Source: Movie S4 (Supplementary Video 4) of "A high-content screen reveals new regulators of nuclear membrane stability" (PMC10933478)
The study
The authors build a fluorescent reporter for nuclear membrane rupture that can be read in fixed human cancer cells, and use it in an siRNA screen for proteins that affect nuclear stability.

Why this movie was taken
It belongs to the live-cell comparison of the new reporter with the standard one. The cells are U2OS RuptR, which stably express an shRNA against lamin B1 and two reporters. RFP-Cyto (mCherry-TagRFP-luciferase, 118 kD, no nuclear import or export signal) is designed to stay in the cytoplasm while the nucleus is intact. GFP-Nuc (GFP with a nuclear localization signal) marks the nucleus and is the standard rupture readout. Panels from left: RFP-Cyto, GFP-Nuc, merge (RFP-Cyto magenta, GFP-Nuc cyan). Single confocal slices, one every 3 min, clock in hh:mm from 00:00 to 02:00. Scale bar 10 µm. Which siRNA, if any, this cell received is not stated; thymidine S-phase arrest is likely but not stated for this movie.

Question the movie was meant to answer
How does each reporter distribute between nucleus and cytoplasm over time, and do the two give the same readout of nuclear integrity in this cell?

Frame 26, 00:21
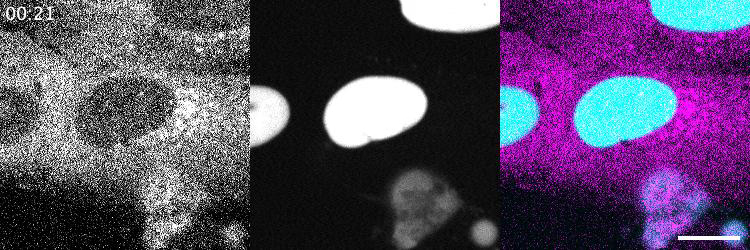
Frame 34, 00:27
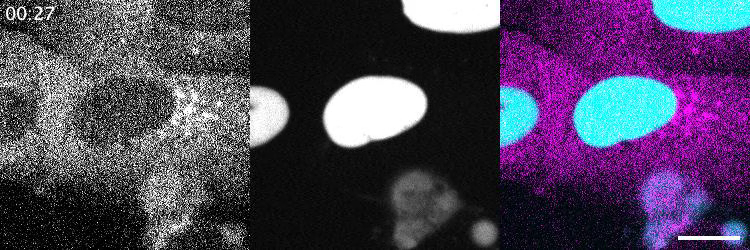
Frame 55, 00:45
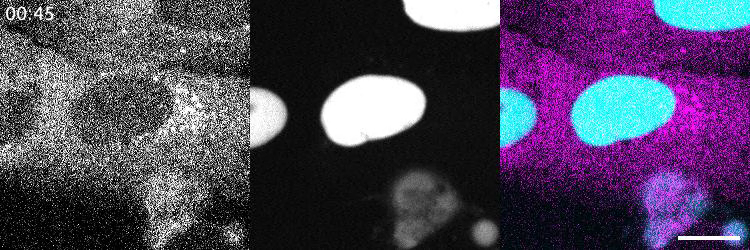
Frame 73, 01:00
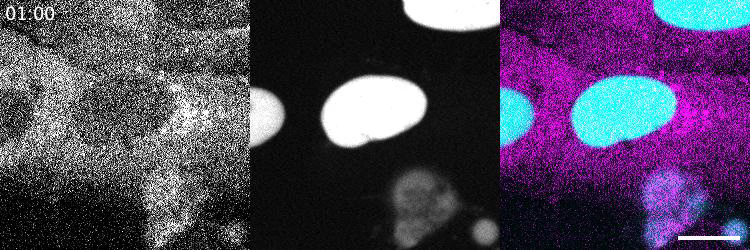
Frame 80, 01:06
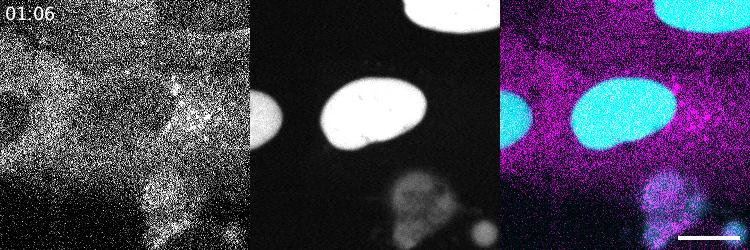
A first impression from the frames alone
RFP-Cyto entry does not slow as the gradient shrinks, so permeability may be increasing. Frames (ratios in the notes): about 0.51, 0.56, 0.64, 0.69, 0.82, 0.88 and 1.0 at 00:00, 00:27, 00:45, 01:00, 01:21, 01:27 and 01:42, then flat. Known: passive entry through a hole of constant size should slow as the concentration difference falls. Inference: here the remaining difference closes faster late than early, so a lesion fixed at the start fits poorly. A growing gap, an increasing number of leaky pores or a series of small openings fits better. The ratios are noisy and the true equilibrium ratio is unknown.

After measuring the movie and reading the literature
One nucleus seems to grow gradually leakier
In one cancer cell that the authors label a false positive, a large cytoplasmic protein enters the nucleus faster and faster over about 90 minutes while a faint leak of the nuclear marker rises in the same cell, which suggests, but from one cell cannot prove, a barrier that loosens step by step.

What is missing comes first: this is 1 cell, the decisive test (repeated photobleaching) could not be run, and rising permeability was not formally tested against a single late opening.

The authors present the cell as a false positive: RFP-Cyto enters the nucleus without the expected loss of GFP-Nuc. The first reader noticed that entry does not slow as the gradient shrinks. I re-measured it from 41 distinct images.

The acceleration is real. Against the cell's own cytoplasm the nuclear ratio rises from 0.56 to 1.07, with slopes of 0.12, 0.20, 0.41 and 0.28 per hour in successive half hours. Curvature over 90 min is positive with every reference, and constant permeability from the start fails at all four ceilings simulated. The two neighbouring nuclei drift upward only slightly by most references, though one rises more against a darkening ring. The reported plateau after 01:42 is not there.

The green channel adds something. Brightened averages show GFP-Nuc filling this cell's outline. The excess rises from about 1.3 to 4.9 grey levels, and a ramp from 28 to 86 min or a logistic beats one step. So both reporters probably register a weak leak, hidden because import returns GFP to the nucleus. If so, this cell is a slow true leak, not a false positive.

How far GFP proves growing permeability is less sure. After the brief rupture in Video 5 it clears within minutes, which suggests that it tracks the current leak. But in Video 1 it takes about 30 min to peak after an abrupt rupture, and here it correlates with the RFP level (0.96) more than its rate (0.59). A lagging GFP signal could turn a late step into a ramp. I put progressive or multi-step loosening at about 60% and one late opening at about 20%.

It does not repeat: all 3 ruptures measured (Videos 1, 3, 5) are abrupt, and the intact cell of Video 1 shows neither change.

A widening hole, more holes, loosened pores and brief openings under 3 min cannot be separated; the cause is untested. Early apoptotic leakiness to a protein of about 104 kDa is known, though this nucleus does not shrink. The paper scores ruptures by rapid change, and the figures I opened do not plot this trace. What is new is one accelerating dual-reporter example of a known kind of barrier loss.

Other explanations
1. One constant lesion opening late (about 25-50 min): about 20%. Worse fit at ceiling 1.1 (AICc -268.6 against -301.3); with an unlimited ceiling -308.6, nearly equal to the GFP-driven model (-311.0) but at an implausible ceiling of 50. It predicts a GFP step unless GFP equilibrates slowly, as Video 1 allows.
2. Several small brief openings: included in the 60%. A two-rate RFP fit with a change near 55 min (-325.7) is close to the logistic (-330.3). No GFP spike-and-decay is seen, but events under 3 min are unresolved.
3. Focus drift or cytoplasm overlapping the nucleus: about 10% as main cause. The paper warns of focal-plane effects, neighbours drift slightly upward, nuclear area rises 7% (5430 to 5823 px) and the ratio exceeds 1. Against it: the central rise is about tenfold that of the left neighbour's and GFP fills the cell outline.
4. Bleaching, background, clipping: about 3%. Background is flat and plain and corrected means agree.
5. RFP bleed-through as the GFP rise: about 2%; cytoplasmic RFP falls as GFP rises.
6. Falling import plus a slow constant leak: about 5%. Falling import can raise cytoplasmic GFP but cannot move RFP-Cyto, which has no NLS; it is not measured.
Early cell-death leakiness is a possible cause within the main explanation, untested; no shrinkage or blebbing by 120 min.

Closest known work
Nearest: PMC7184752 (opened, review): early, pre-caspase leakiness lets 4xCherry (about 104 kDa) into the nucleus and redistributes transport factors. Same: interphase barrier loss to a protein near RFP-Cyto's size, before visible death. Differs: stress-induced; no accelerating single-cell dual-reporter trace in the passages read. What is left as new is only that trace, in 1 cell, and the GFP leak hidden in a cell labelled a false positive.
PMC10933478 (opened; source): same movie, kinetics and faint GFP leak not reported in the parts opened.
PMC7614780 (opened): nuclear force raises pore permeability, with less effect on larger cargo. Graded permeability, but weak support at 118 kD.
PMC13761373 (opened): NLS-GFP bleb ruptures, recovery usually within 10-15 min.
PMC8657813 (opened) and PMC11445188 (opened): repair studies; no matching slow trace in the passages searched.
PMC10376917 (not opened; abstract): hexanediol opens yeast pores to a 177 kDa reporter.

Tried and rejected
Merge panel as a readout of nuclear GFP: core 246.1 to 245.1, near saturation, uninformative. Left ring as cytoplasm: much of it is the left neighbour, so the GFP-outlined territory was used. Permeability as slope/(ceiling minus ratio): meaningless late, including negative values, because the ratio passes the ceiling. Entry proportional to GFP excess: better than constant, incomplete, and worse than a simple rise with a free ceiling. GFP as a pure rate signal: not supported by correlation (0.59 against 0.96 for level). Local entry site: not visible at this noise level. 10 title-and-abstract searches found no slow accelerating trace.

